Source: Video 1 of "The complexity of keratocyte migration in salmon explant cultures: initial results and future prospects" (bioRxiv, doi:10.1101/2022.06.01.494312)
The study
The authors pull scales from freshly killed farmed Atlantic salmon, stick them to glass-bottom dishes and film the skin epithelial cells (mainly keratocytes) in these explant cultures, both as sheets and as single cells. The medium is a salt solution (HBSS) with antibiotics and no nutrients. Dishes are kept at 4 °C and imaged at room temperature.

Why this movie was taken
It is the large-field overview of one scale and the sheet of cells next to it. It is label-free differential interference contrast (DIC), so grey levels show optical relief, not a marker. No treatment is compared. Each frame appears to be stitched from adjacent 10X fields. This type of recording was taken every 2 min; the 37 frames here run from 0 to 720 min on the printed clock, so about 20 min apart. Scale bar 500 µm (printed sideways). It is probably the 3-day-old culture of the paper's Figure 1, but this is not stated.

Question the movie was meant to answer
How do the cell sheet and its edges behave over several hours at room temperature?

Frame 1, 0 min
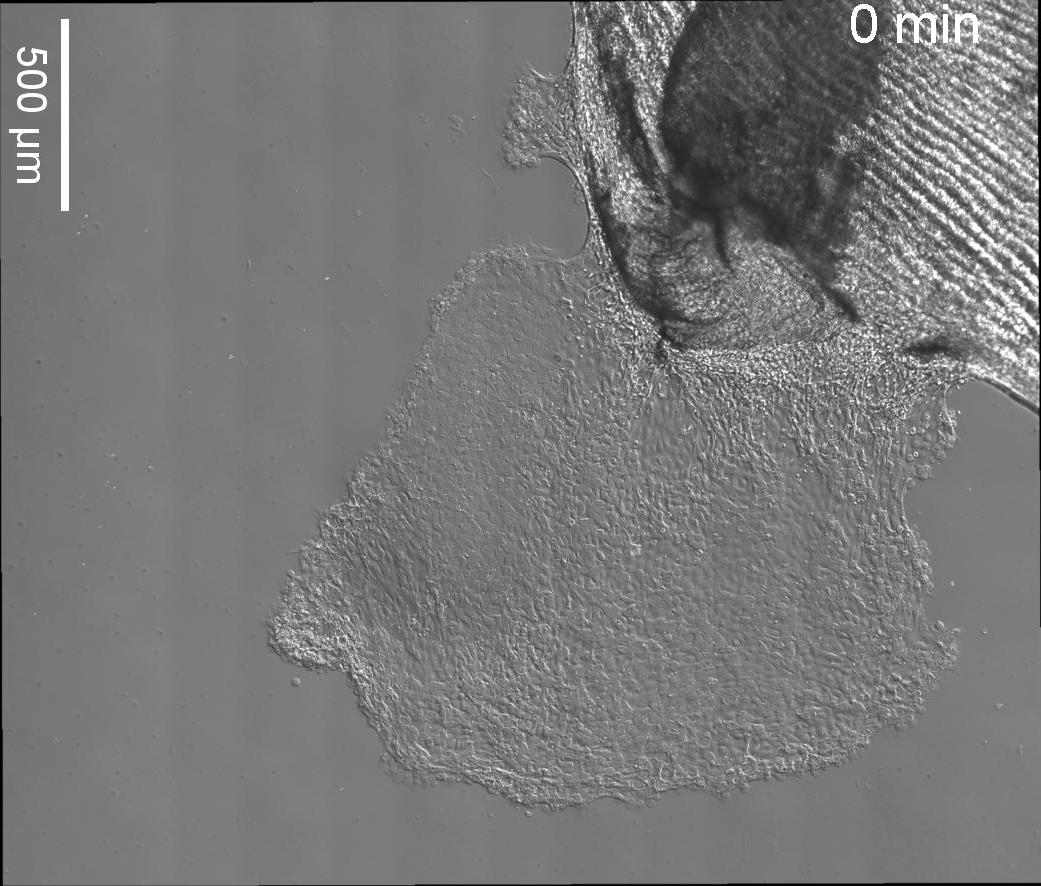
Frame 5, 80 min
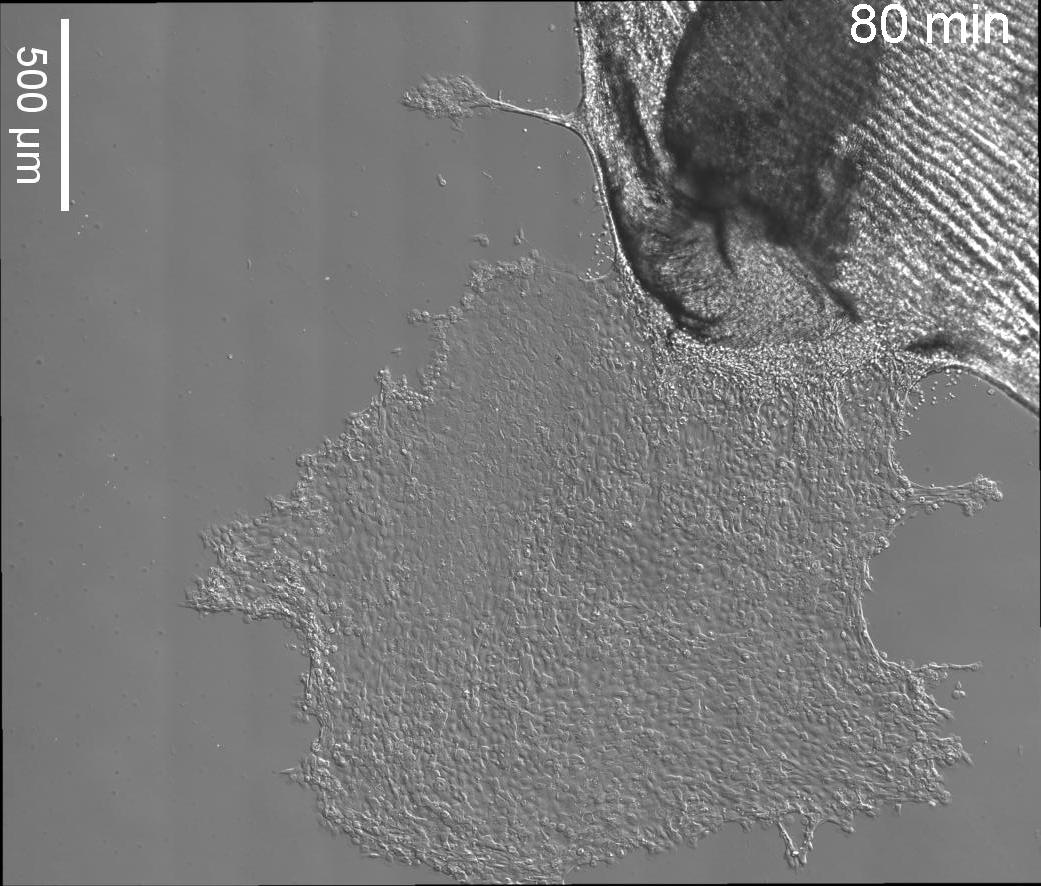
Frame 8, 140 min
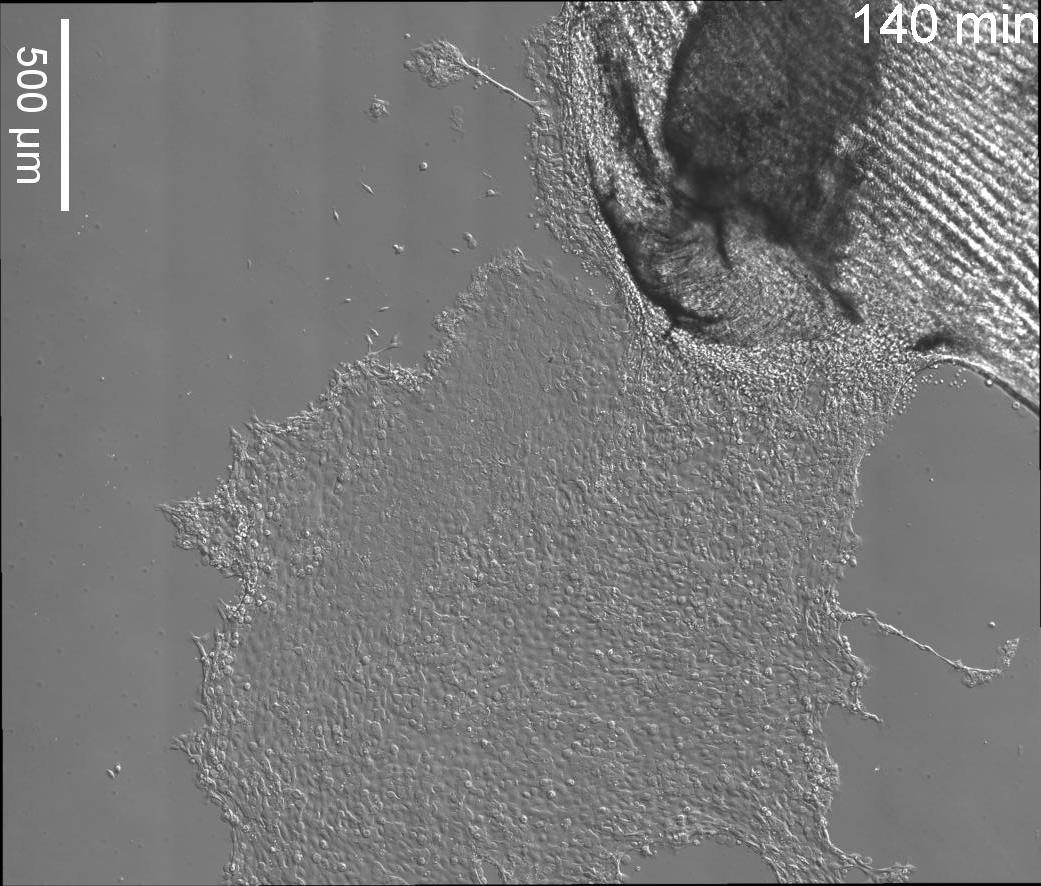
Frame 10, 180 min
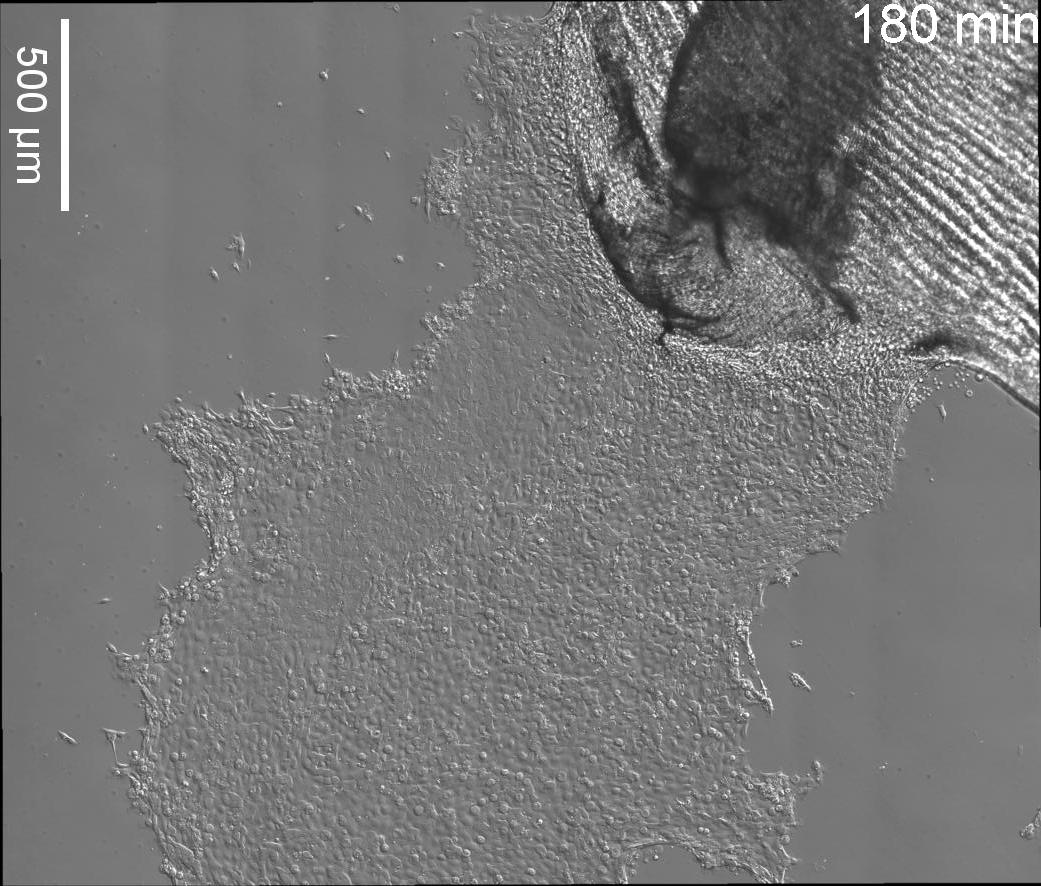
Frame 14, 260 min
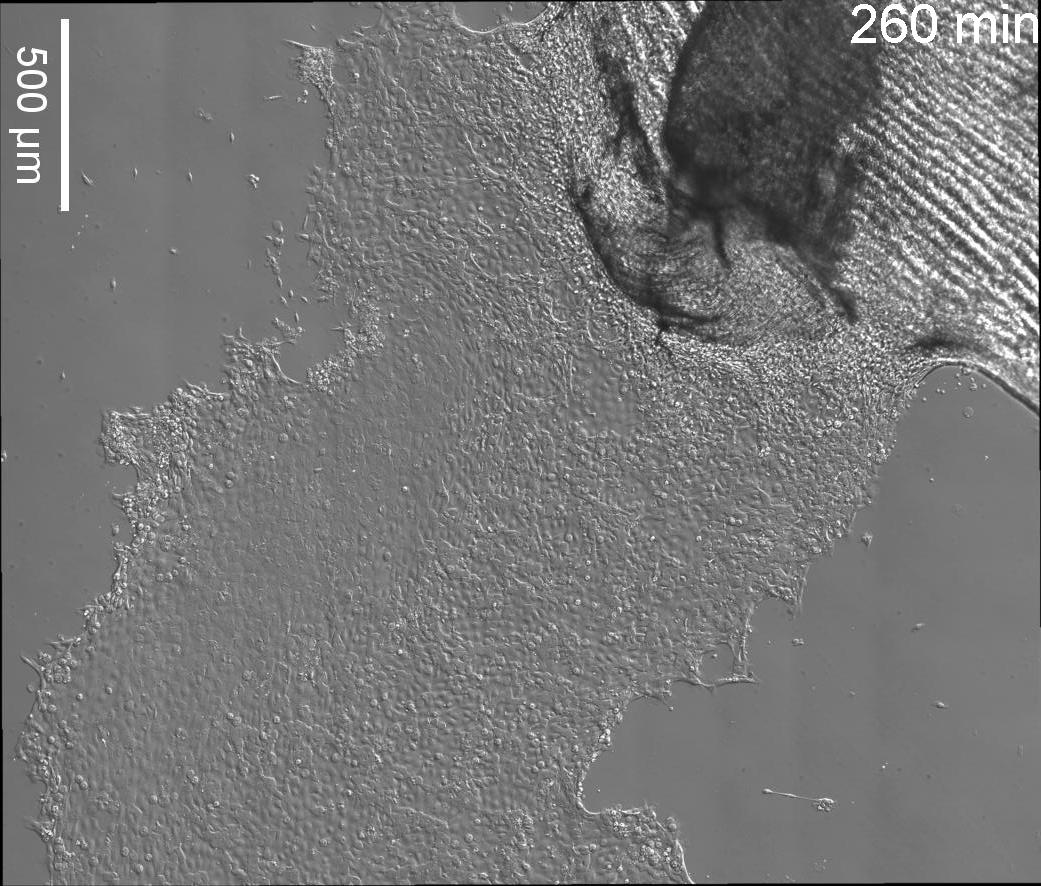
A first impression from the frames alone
A taut scale margin holds for 100 min, then releases a second collective wave within about 20 min. Seen: the smooth concave margin barely changes until 100 min, shows lobes at 120 min, spreads mostly between 120 and 140 min, and joins the main sheet by 160-180 min. Neighbouring tissue on the same scale was already crawling, so room temperature alone does not explain a delay at this one site. Inference: the margin behaves like a threshold gate (a contractile edge that fails, or stored cells that become motile) rather than slowly gaining speed. Division would be too slow. The cause is not visible.

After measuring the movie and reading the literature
Skin edge pulls back, then reverses and spreads
In one film, one bare edge of a salmon scale mostly pulled slowly back for about 100 minutes, then put out crawling cells in front of its smooth rim, and by the next pictures the tissue behind had reversed and followed outward as a second sheet; the cause was not tested.

A salmon scale carries a store of skin epithelium that crawls off onto glass. At one bare stretch, between a small outgrowth and the main sheet, the first reader saw a taut edge hold for 100 min and then release a second wave. The decisive tests (2 min frames, z order, actin or myosin staining, cutting the rim) could not be run, so the cause is untested. What follows is one margin in one movie.

The event is real. Onset falls at 100-140 min in 37 of 39 rows, and rigid parts of the scale do not move. Three corrections matter.

First, most of the edge did not hold still. Two of four stretches drew back about 44 and 75 µm, partly as the small outgrowth narrowed; the top stretch stayed still, as the reader said. The tissue fringe crept inward 44-52 µm in two slightly overlapping patches, while two others hardly moved.

Second, lobes appear outside the rim. At 120 min it looks unbroken behind the lower lobe and is unclear behind the upper one. In 3 of 3 usable rows it has not moved outward by then; at 140 min it has. The fringe pauses while lobes grow and reverses in the next interval, by 57-78 µm in the end. So lobes come before reversal, but by only one 20 min step; a short recoil or a local break could be hidden.

Third, the speed is not a burst. The front moves at 4-6.5 µm/min in its first full step and 0.7-9.3 later, against 3-5 µm/min for the main sheet.

Repetition is weak. In the one other movie that shows margins, 1 of 5 bands threw out tissue suddenly after 360 still minutes, without an obvious rim, and withdrew; 2 never released and 2 are unreadable. A bright-rimmed hole closed gradually. Another rimmed corner of the main scale held for most of 720 min, so release here is local and not set by the clock.

I favour a switch from retraction to spreading, led by cells passing the rim (0.45, inferred). Rim failure (0.20), a supply delay (0.15) and loss of an outside pull (0.13) stay open.

The source paper does not report it; it says only that where an avalanche leaves a scale is hard to predict, and Fig. 1 shows the later state. The nearest opened paper, PMC8918985, shows layered keratocyte sheets with raised concave bridges. What remains new is the retract, bypass, reverse sequence, seen once. The authors' archived 2 min frames would test its order.

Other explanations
1. Rim fails, tissue springs out: 0.20. For: rim and fringe both move outward in the same interval, 120-140 min; local rupture behind the upper lobe not excluded. Against: rim unbroken behind the lower lobe at 120 min with the front about 80 µm ahead; reversal spread over at least 40 min.
2. Stored cells become available or motile then (supply delay): 0.15. For: outbreak from a margin without an obvious rim in the two-scale movie, 1 of 5 bands. Against: does not by itself explain retraction and reversal.
3. Loss of pull by outgrowth or main sheet: 0.13. For: outgrowth narrows over the same 100 min. Against: its strand is still attached at 120-140 min.
4. Artefact (drift, focus, tilt, hidden front): 0.04. Against: 0 px in rigid patches; no textured front on the bare glass in frames 1-5. Tilt of the fringe alone is not excluded for the reversal.
5. Uniform warming lag: 0.03. Against: a neighbouring margin moved from the start, another was held for hours.

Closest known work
Nearest opened: PMC8918985 (passages). Fish keratocyte sheets come off scales within an hour, the scale acts as a cell reservoir, and sheets contain raised non-adherent cells and bridges with concave edges. Same: system, layering, raised concave edges. Left as new: a scale margin that retracts, then is passed by lobes and reverses; not in the passages read.
PMC4510701 (passages): MDCK gaps and wounds; smooth cable edges and lamellipodial crawling compete, set by curvature. Same: two edge modes. Differs: no timed release, other cells.
PMC3167843 (passages): epithelial sheet under tension retracts over more than 100 µm when an edge is freed. Same: retraction behind an edge. Differs: induced, over minutes.
PMC12462119 (passages): salmon keratocyte avalanches after 2-3 days at 4 °C; no edge dynamics in passages read.
Abstract openings only: PMC12527913, edge curvature and migration mode; PMC12442610 and PMC11908352, active wetting.
A recalled paper on follower cells interrupting a keratocyte edge cable was searched and not returned: unchecked, and it could reduce novelty.

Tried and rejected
Bright-dot count of round cells: 0-2 found where many are plainly visible at 60-120 min, so it fails on a visible case and is not used. First texture front jumped to 681 or 440 px in some rows; replaced by a gap-tolerant front. Rim by brightest pixel: usable in 3 of 7 rows. Connected area (0.157 mm2 at 0, 0.139 at 100, 0.209 at 140, 0.269 at 160 min) includes outgrowth and scale tissue, so only supporting. A first single fringe patch gave the same reversal; with 4 patches only 2 moved strongly. Two-scale front trace: bands y380-480 are noisy and not used. Main sheet bottom edge reaches the field limit by 80 min, so is a short reference. Cell tracking not attempted, since 20 min steps exceed a cell length. Shed particles as trigger rejected: they also sit by a margin that does not release for hours.

